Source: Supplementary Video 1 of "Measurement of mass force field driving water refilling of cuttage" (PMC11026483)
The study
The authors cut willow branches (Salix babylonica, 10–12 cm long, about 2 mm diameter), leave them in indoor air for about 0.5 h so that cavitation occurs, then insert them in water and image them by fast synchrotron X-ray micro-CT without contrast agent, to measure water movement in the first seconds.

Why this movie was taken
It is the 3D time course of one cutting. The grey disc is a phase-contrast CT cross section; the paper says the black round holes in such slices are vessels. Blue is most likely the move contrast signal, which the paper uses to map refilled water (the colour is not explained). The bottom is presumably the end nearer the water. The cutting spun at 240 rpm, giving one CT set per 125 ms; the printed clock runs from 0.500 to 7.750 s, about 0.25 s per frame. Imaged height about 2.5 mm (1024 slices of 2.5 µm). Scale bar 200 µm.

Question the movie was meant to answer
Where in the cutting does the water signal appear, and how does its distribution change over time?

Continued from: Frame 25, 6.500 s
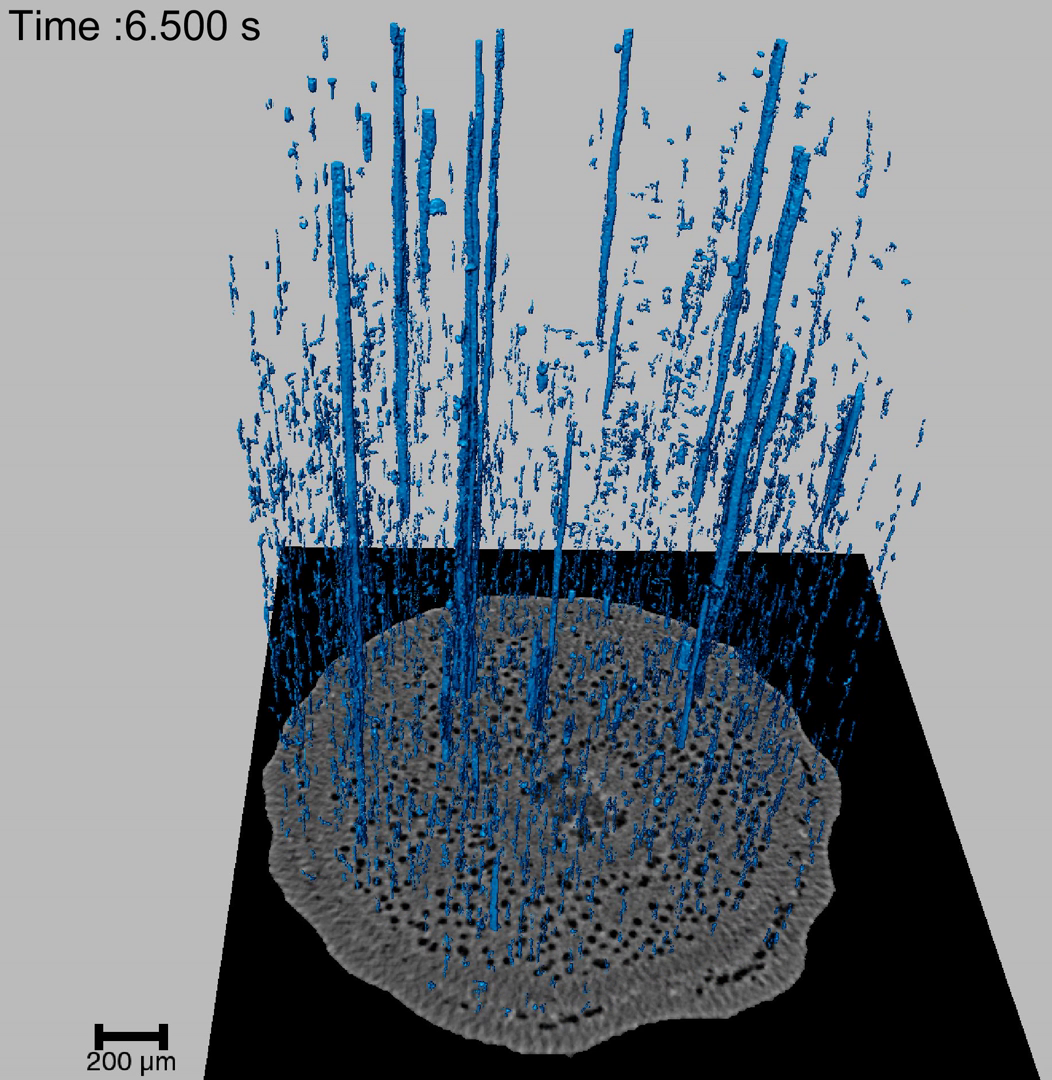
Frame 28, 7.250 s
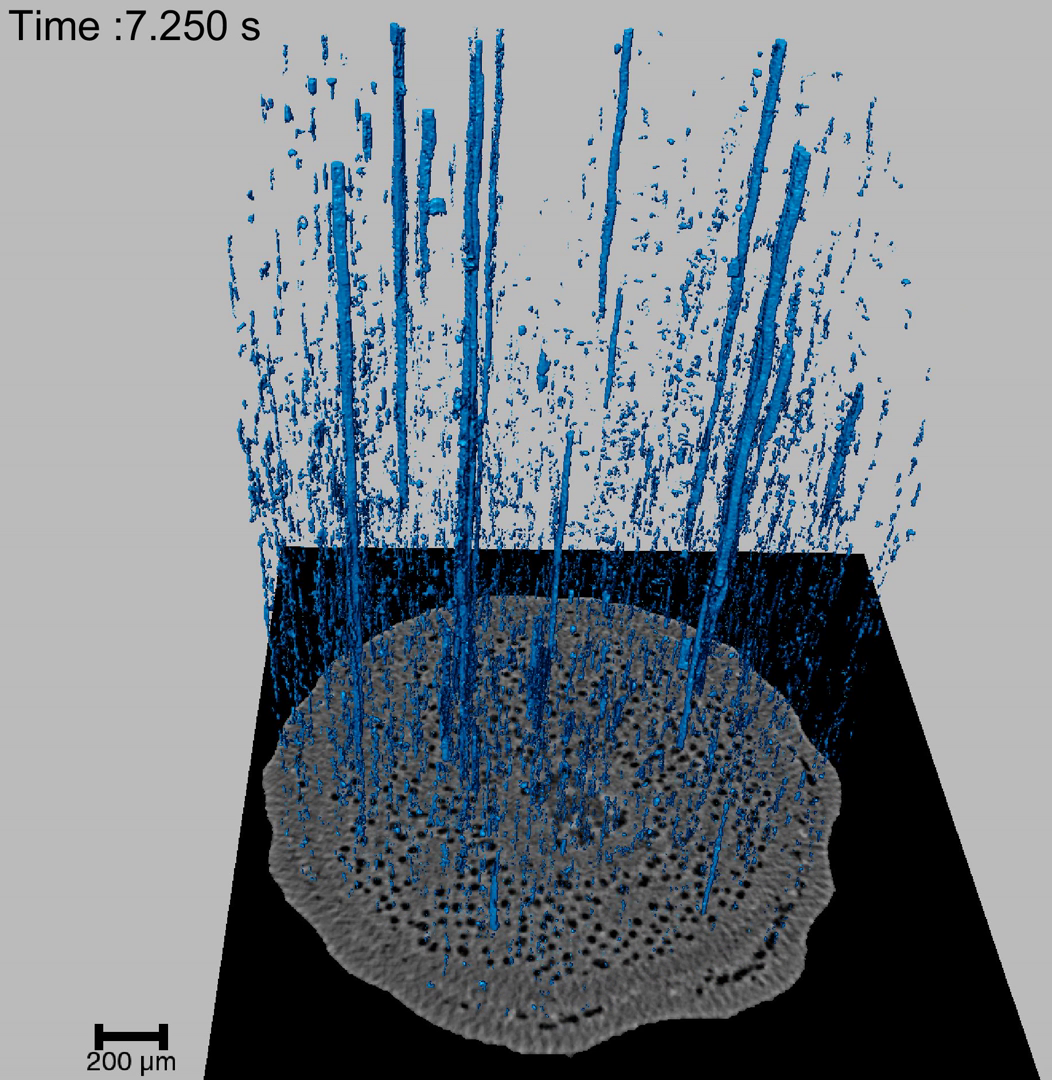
Water has now largely settled, within view, in the vessels it entered early, while at least one further vessel is only beginning to fill. The tops of the tall columns stay put, and the thin strand near the pith, which had almost stopped, now holds. In the outer wood on the near side, a faint broken trace at 7.0 s becomes a distinct axial strand by 7.25 s, well away from the other columns and about half a millimetre long. Conduits therefore still start independently, probably because each has its own trapped gas or entry resistance.

Lower down, signal thickens a little around the short body near the pith and among strands beside the main column's base, so more water may be arriving near the presumed water end, although fine threads add signal there too.

The fine threads thin abruptly at 7.0 s across the whole stem, and several established columns narrow slightly at the same moment, including the shorter strand of the flank bundle, which turns ragged. A change shared by unconnected vessels points to altered contrast or slight stem displacement rather than water leaving any one of them.

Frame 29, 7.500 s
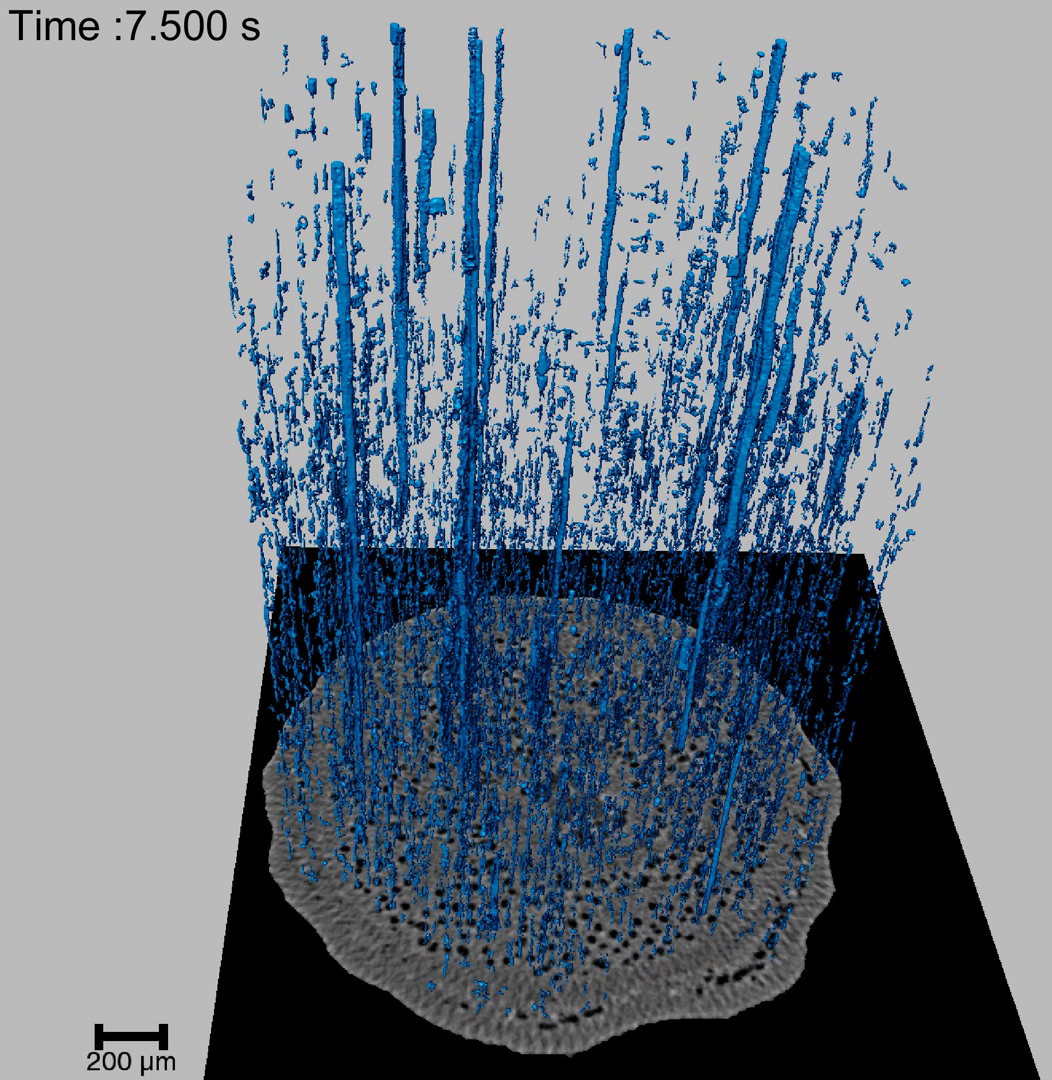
Water is still advancing in the vessel that began filling last, while the established columns show no further gain within view. The strand in the outer wood on the near side climbs well beyond its height at 7.250 s from a nearly fixed lower end: its solid part lengthens by about half, some 0.3 mm in 0.25 s, with broken signal above it. That favours a meniscus moving up a newly opened conduit, and a speed of about 1 mm/s again fits physical entry better than osmotic refilling by living cells. Most of the tall columns already end at the limit of the imaged volume, so their fixed tops say nothing about whether water still moves above. The strand near the pith ends inside the volume, and its water is probably pinned or held by trapped gas.

Fine threads multiply abruptly through the whole stem at once, and some short fragments lie across the axis rather than along it. Vessels filling upward would not produce that pattern, so slight stem displacement or noise remains likelier. This background makes other small gains hard to judge, including the thickening I noted low in the stem.

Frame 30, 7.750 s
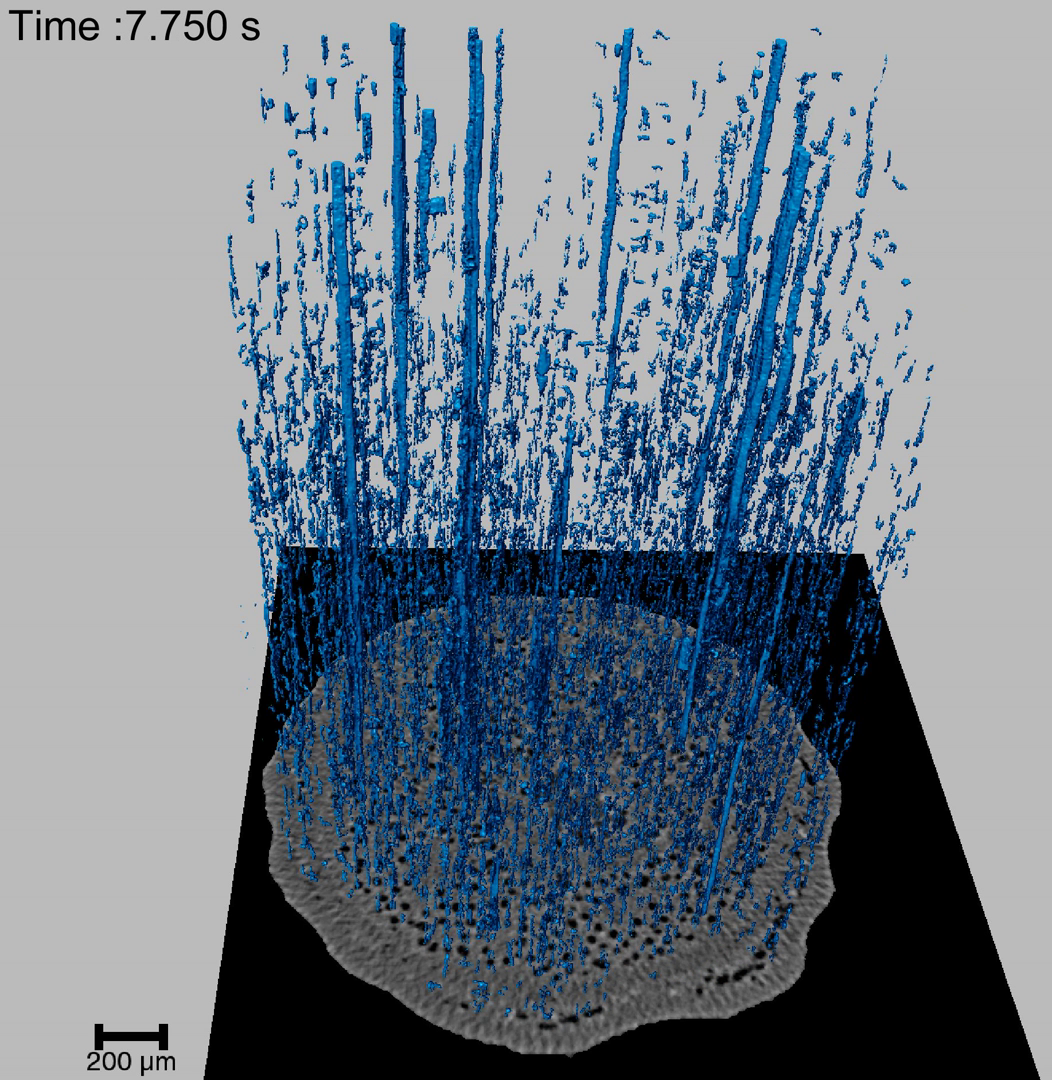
Water continues to race up the vessel that began filling last, in the outer wood on the near side. From its nearly fixed lower end, the strand nearly doubles in visible length, gaining about 0.7 mm in 0.25 s, more than in the previous interval. Simple capillary rise should slow as a column lengthens and drag grows. The speeding up may mean that a long water column already lies below the visible end, so this extra length adds little resistance, that the meniscus has just cleared an obstruction, or that it is joining water already present above, where broken signal showed earlier. Its upper part is thin, so the lumen may not yet be full.

The other large columns keep their tops. Most of the tallest end flat at one common height in the stem, so they have probably reached the limit of the imaged volume rather than stopped. Fine threads stay dense throughout the stem and still say little about filling.

Over the record, water thus appears in a scattered minority of vessels, each starting and pausing on its own, rather than as one front. The speed favours physical entry, but the movie does not test what living cells contribute.

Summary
Willow wood carries water in vessels: dead, walled tubes joined sideways by pits. Drying lets gas in, and rewetting should draw water back by capillarity, with trapped gas, viscous drag and vessel junctions setting the pace. From 0.500 to 2.500 s, diffuse threads gave way to discrete columns in scattered vessels. The tallest slowed near a kink, then shot up between 1.5 and 1.75 s to the top of the imaged volume. Between 2.5 and 4.5 s, one flank column spread both ways, the thick flank bundle climbed, neighbouring segments came to lie side by side, and vessels beside the tallest column filled. Stalled columns surged again near 5.0 and 5.5 s; similar stops and accelerations occur at perforation plates (PMC6331423). By about 6.5 s most large columns had reached the limit of the view. A new strand in the near outer wood climbed from 7.0 to 7.750 s, speeding up to roughly 3 mm/s.

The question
The movie answers partly. Signal appears as long axial columns in roughly a dozen or more vessels, a small minority of the hundreds of lumens, scattered through the wood. It first forms separate segments at several heights (2.500 s), which lengthen until several columns span much of the volume (5.500 s). Vessels start, pause and advance independently; the late strand (7.250 and 7.750 s) shows this best. No uniform front rises from the presumed water end.

The diffuse threads at 0.500 s and after about 5 s, densest low down, could hide weak filling. They jump or drop through the whole stem within one interval, so they are probably displacement or noise. Signal is not water volume, columns leave the imaged height, and the driving force is untested.

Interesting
1. The tall flank column's lower end moves toward the presumed water end while its top rises, from about 1.5 to 3.5 s and then no further. Water may enter sideways through pits, as in rewetted maize leaf vessels that filled upward and downward from one point (PMC4921478). Confidence is moderate, since delayed signal from water already below could mimic it. Absolute-density CT and pit mapping of that vessel would test this.

2. Signal is lost behind or within some columns: the mid-stem column's lower end shifts upward from 2.500 to 7.250 s, the high segment fades between 3.0 and 4.25 s, and the tallest column narrows by about a fifth while its neighbour thickens. Water could be moving on or passing between vessels, or a motion-based signal could fade after water arrives. I am sure of the change, not its cause. Static scans before and after would separate these.

3. A short sideways stub sits on an upper column from 3.0 s onward, appearing just after the column's tip passed that height. It may be water at a contact with a neighbouring vessel. Confidence is low, since overlapping objects in projection could look the same. Slicing the volume there, then sectioning the wood for pits, would decide.

